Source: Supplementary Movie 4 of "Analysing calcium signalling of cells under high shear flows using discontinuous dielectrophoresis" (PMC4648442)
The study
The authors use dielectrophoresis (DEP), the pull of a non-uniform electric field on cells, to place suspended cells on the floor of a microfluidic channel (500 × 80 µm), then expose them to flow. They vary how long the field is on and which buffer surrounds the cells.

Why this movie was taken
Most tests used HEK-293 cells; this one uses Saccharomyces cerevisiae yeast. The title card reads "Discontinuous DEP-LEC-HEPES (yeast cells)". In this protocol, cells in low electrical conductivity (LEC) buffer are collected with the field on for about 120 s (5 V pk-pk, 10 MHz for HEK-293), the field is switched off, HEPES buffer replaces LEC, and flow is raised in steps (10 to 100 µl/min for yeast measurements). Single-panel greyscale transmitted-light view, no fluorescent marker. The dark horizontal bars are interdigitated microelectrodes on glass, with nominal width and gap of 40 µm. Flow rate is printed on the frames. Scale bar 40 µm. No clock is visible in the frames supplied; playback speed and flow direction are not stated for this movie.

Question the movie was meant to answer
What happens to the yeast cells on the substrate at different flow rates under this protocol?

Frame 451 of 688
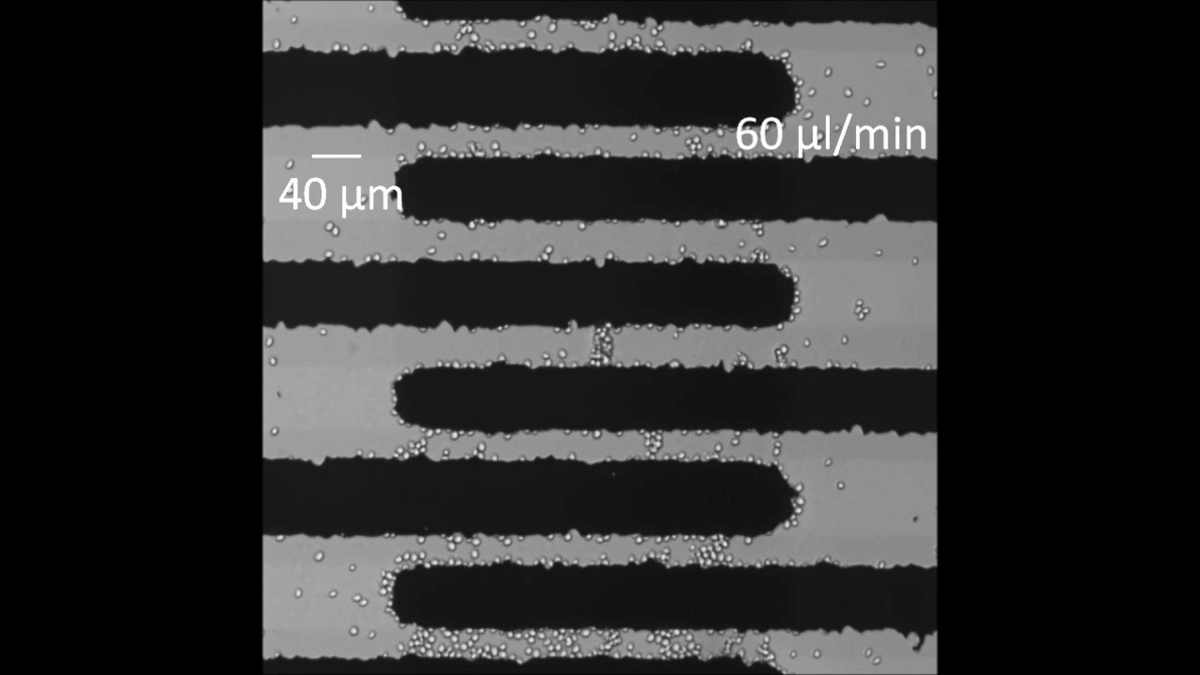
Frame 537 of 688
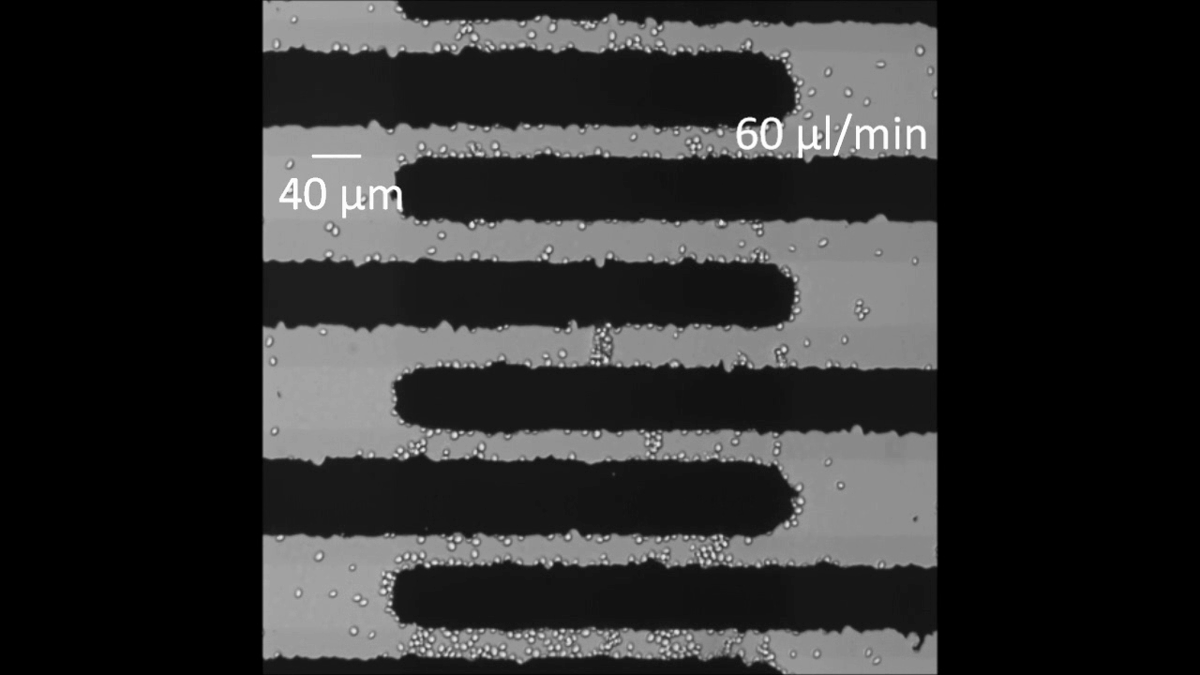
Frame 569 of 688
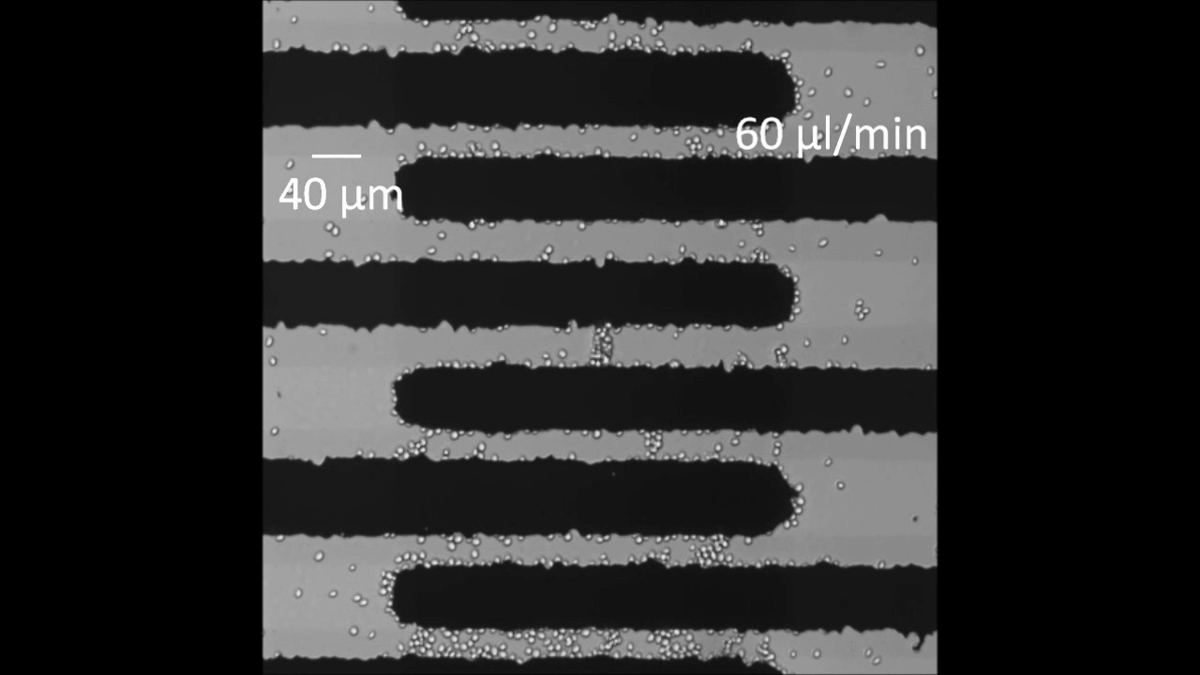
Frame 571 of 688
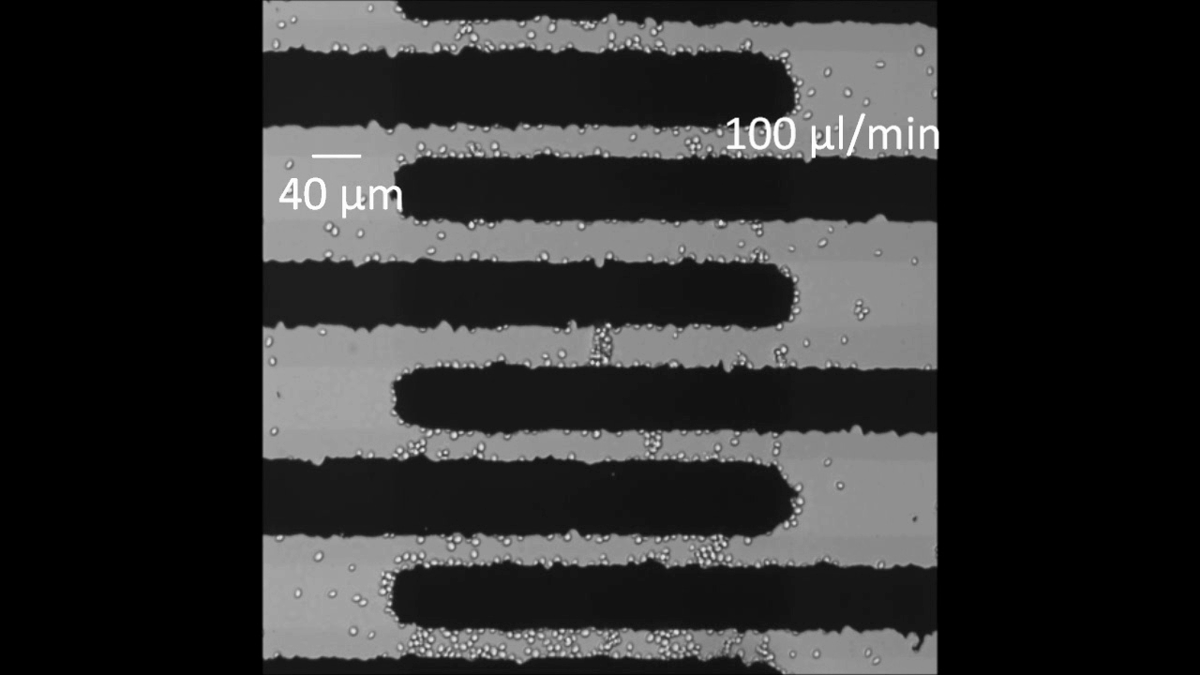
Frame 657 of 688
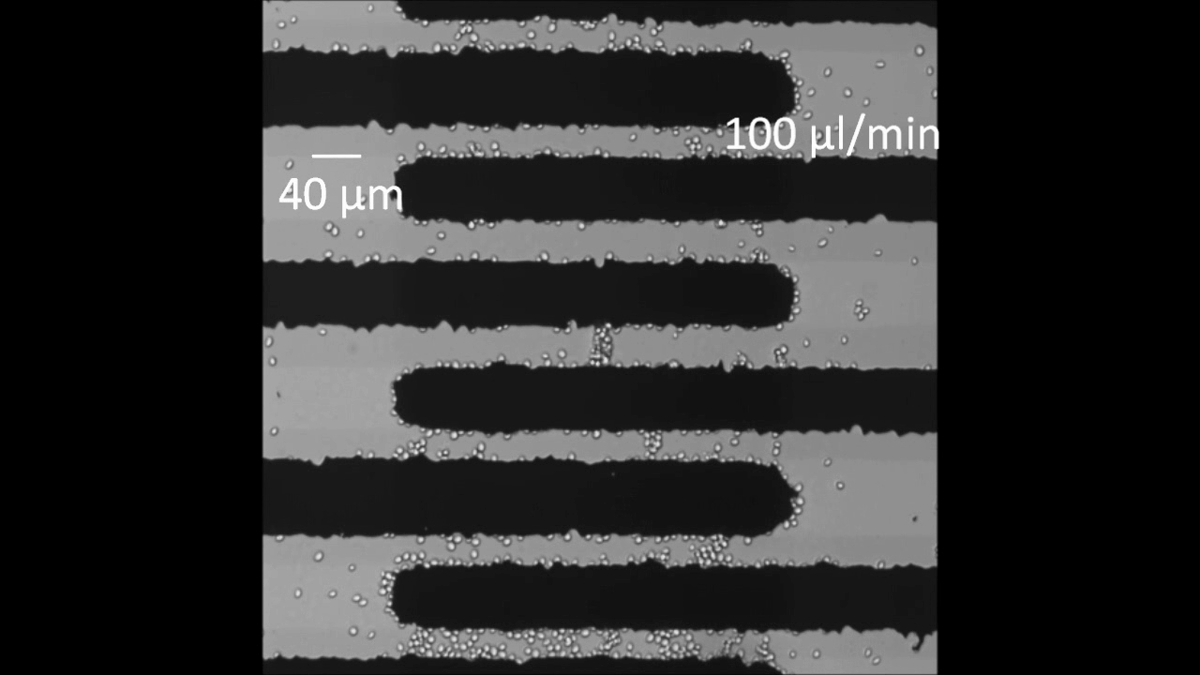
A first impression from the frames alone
New yeast become firmly attached late in the series, at the highest labelled flows. Seen: one or more cells occupy a previously bare edge by 60 µl/min and at least five more are present by 100 µl/min, including a single cell near the mid-gap pair that is absent at frame 569 and stays from 571 to the end. Arrivals at the last step outnumber losses. Inference: cells may attach in HEPES without local capture by the field, or may have settled during a pause, or been released upstream and recaptured. If attachment occurs under flow, prior dielectrophoretic holding is not required for strong adhesion.

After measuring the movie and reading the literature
A few late yeast stick between filmed clips
About seven yeast cells, among some three hundred visible, are newly stuck in the last clip, but all appear in an unfilmed gap between clips, so the movie cannot show whether they attached in strong flow, settled in a pause or slid off the metal.

No frame shows a cell attaching, so the cause is untested. What is seen is simpler. After registration, six clear cells and one probable one are present in the 100 µl/min clip that were absent at 60, against one loss. The cell beside the mid-gap pair is missing through frame 569, present at 571 and steady to the end. At 60, one new site appears at the ragged edge in the bridged gap, with one loss. The two earlier steps give no clear gain; at 10 to 20 all 64 changed sites outside the masked areas were viewed.

These are a few among some three hundred visible cells. An automatic bright-peak count falls from 338 to 322 at the last step. It is sensitive to focus and text, but it means the net gain rests on crops judged by eye.

The film is five short clips joined by hard cuts. In none of the five does anything arrive or leave for good, while the same measure recovers the gains across the last cut. Flow was stepped every 3 minutes, so cells had unfilmed time to attach, settle or slide.

Position weakens the reader's inference. Five of seven late loci lie within 30 px downstream of opaque metal, and four within 8 px, against 14% of glass and 39% of visible cells. Cells hidden over metal could have slid to these places. Only the cell at (830,229) has a long clear run of glass upstream.

The flow at attachment is also unknown. Free cells are many at 10 µl/min and almost gone at 20. At 60 and 100 the trackable objects are blurred blobs at roughly 12-14 and 8.5 px per frame, slower than streaks at 20 and 40. They may be debris near a wall, or flow may have been slack.

The most likely account is ordinary: leftover or released cells stuck in HEPES between clips. Sliding residents are a strong rival. A similar HEK-293 movie has one new cell and shifting residents; absence in the LEC movie was not shown.

The paper reports only net retention (82%; Fig. S5) and no arrivals, but its no-field control shows some HEK cells hold in HEPES without the field. PMC13055298, which I opened, already shows S. cerevisiae attaching from suspension at 1.3-20 Pa with no field. What remains is a caution: if gains are counted as remaining cells, net retention slightly overstates how many original cells stayed. Continuous recording through a step would decide.

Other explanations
1. Residents slid or rolled in from over opaque metal. About 35% for most loci. For: 5 of 7 loci within 30 px downstream of metal and 4 of 7 within 8 px; flow runs up the image (tracks; arrow in Fig. 3); HEK residents shift between clips. Against: 55% of all glass is within 30 px of metal upstream and 81% of visible cells are, so that share alone is not evidence; (830,229) is 139 px away. Not excluded; this is the reader's own refuter.
2. Settling in a pump pause or low flow. Part of the main account. For: the trackable objects at 60 and 100 are defocused blobs at roughly 12-14 and 8.5 px/frame, slower than streaks of roughly 30-60 px/frame at 20 and 40. HEK Movie 3 shows long fast streaks at the same labels. Against: they may be debris near a wall; playback speed is unknown.
3. Field on between clips. About 3%. The paper says field in HEPES makes vortices and bubbles. Field state is not visible.
4. Budding. About 4%: most are isolated; (439,454) touches a resident and (408-413,49) sit next to one.
5. Focus, drift or compression. About 3%: neighbours register within about 0.3 px, but the slim edge cell (660,363) could be focus.

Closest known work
Nearest: PMC13055298 (opened). S. cerevisiae passed from suspension through glass/PDMS channels at 1.34-20.5 Pa, including 3.26 Pa (this movie's nominal top step is 3.5 Pa), and cells attached with no field, even a flo11 knockout. Same: yeast attaching under strong nominal flow. Differs: continuous supply, growth medium, endpoint counts, no held layer.
PMC6707306 (opened): Candida albicans rolls, then attaches firmly in flow, with attachment and detachment together. Other species, hours long.
PMC4648442 (source, opened): no-field HEPES control with HEK cells.
PMC4629795 (abstract only): yeast attached to ITO by a weak negative potential; another mechanism.
Left as new: only that a few cells appear in a dielectrophoretically placed yeast layer between flow steps. Seven searches of open PMC found no report of it.

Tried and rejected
Single-shift difference maps left edge residuals; replaced by minimum over sub-pixel shifts. The first 10-to-20 comparison was swamped by a 10 x 20 px stage shift and text; all 64 later sites were viewed. HEK change counts (48-118 per cut) mix shape change and text and are not gain/loss numbers. The LEC texture test is unchecked. The fixed-threshold cell count is not trusted as a census but is reported because it goes against net gain. Physical speeds dropped: playback rate unknown.

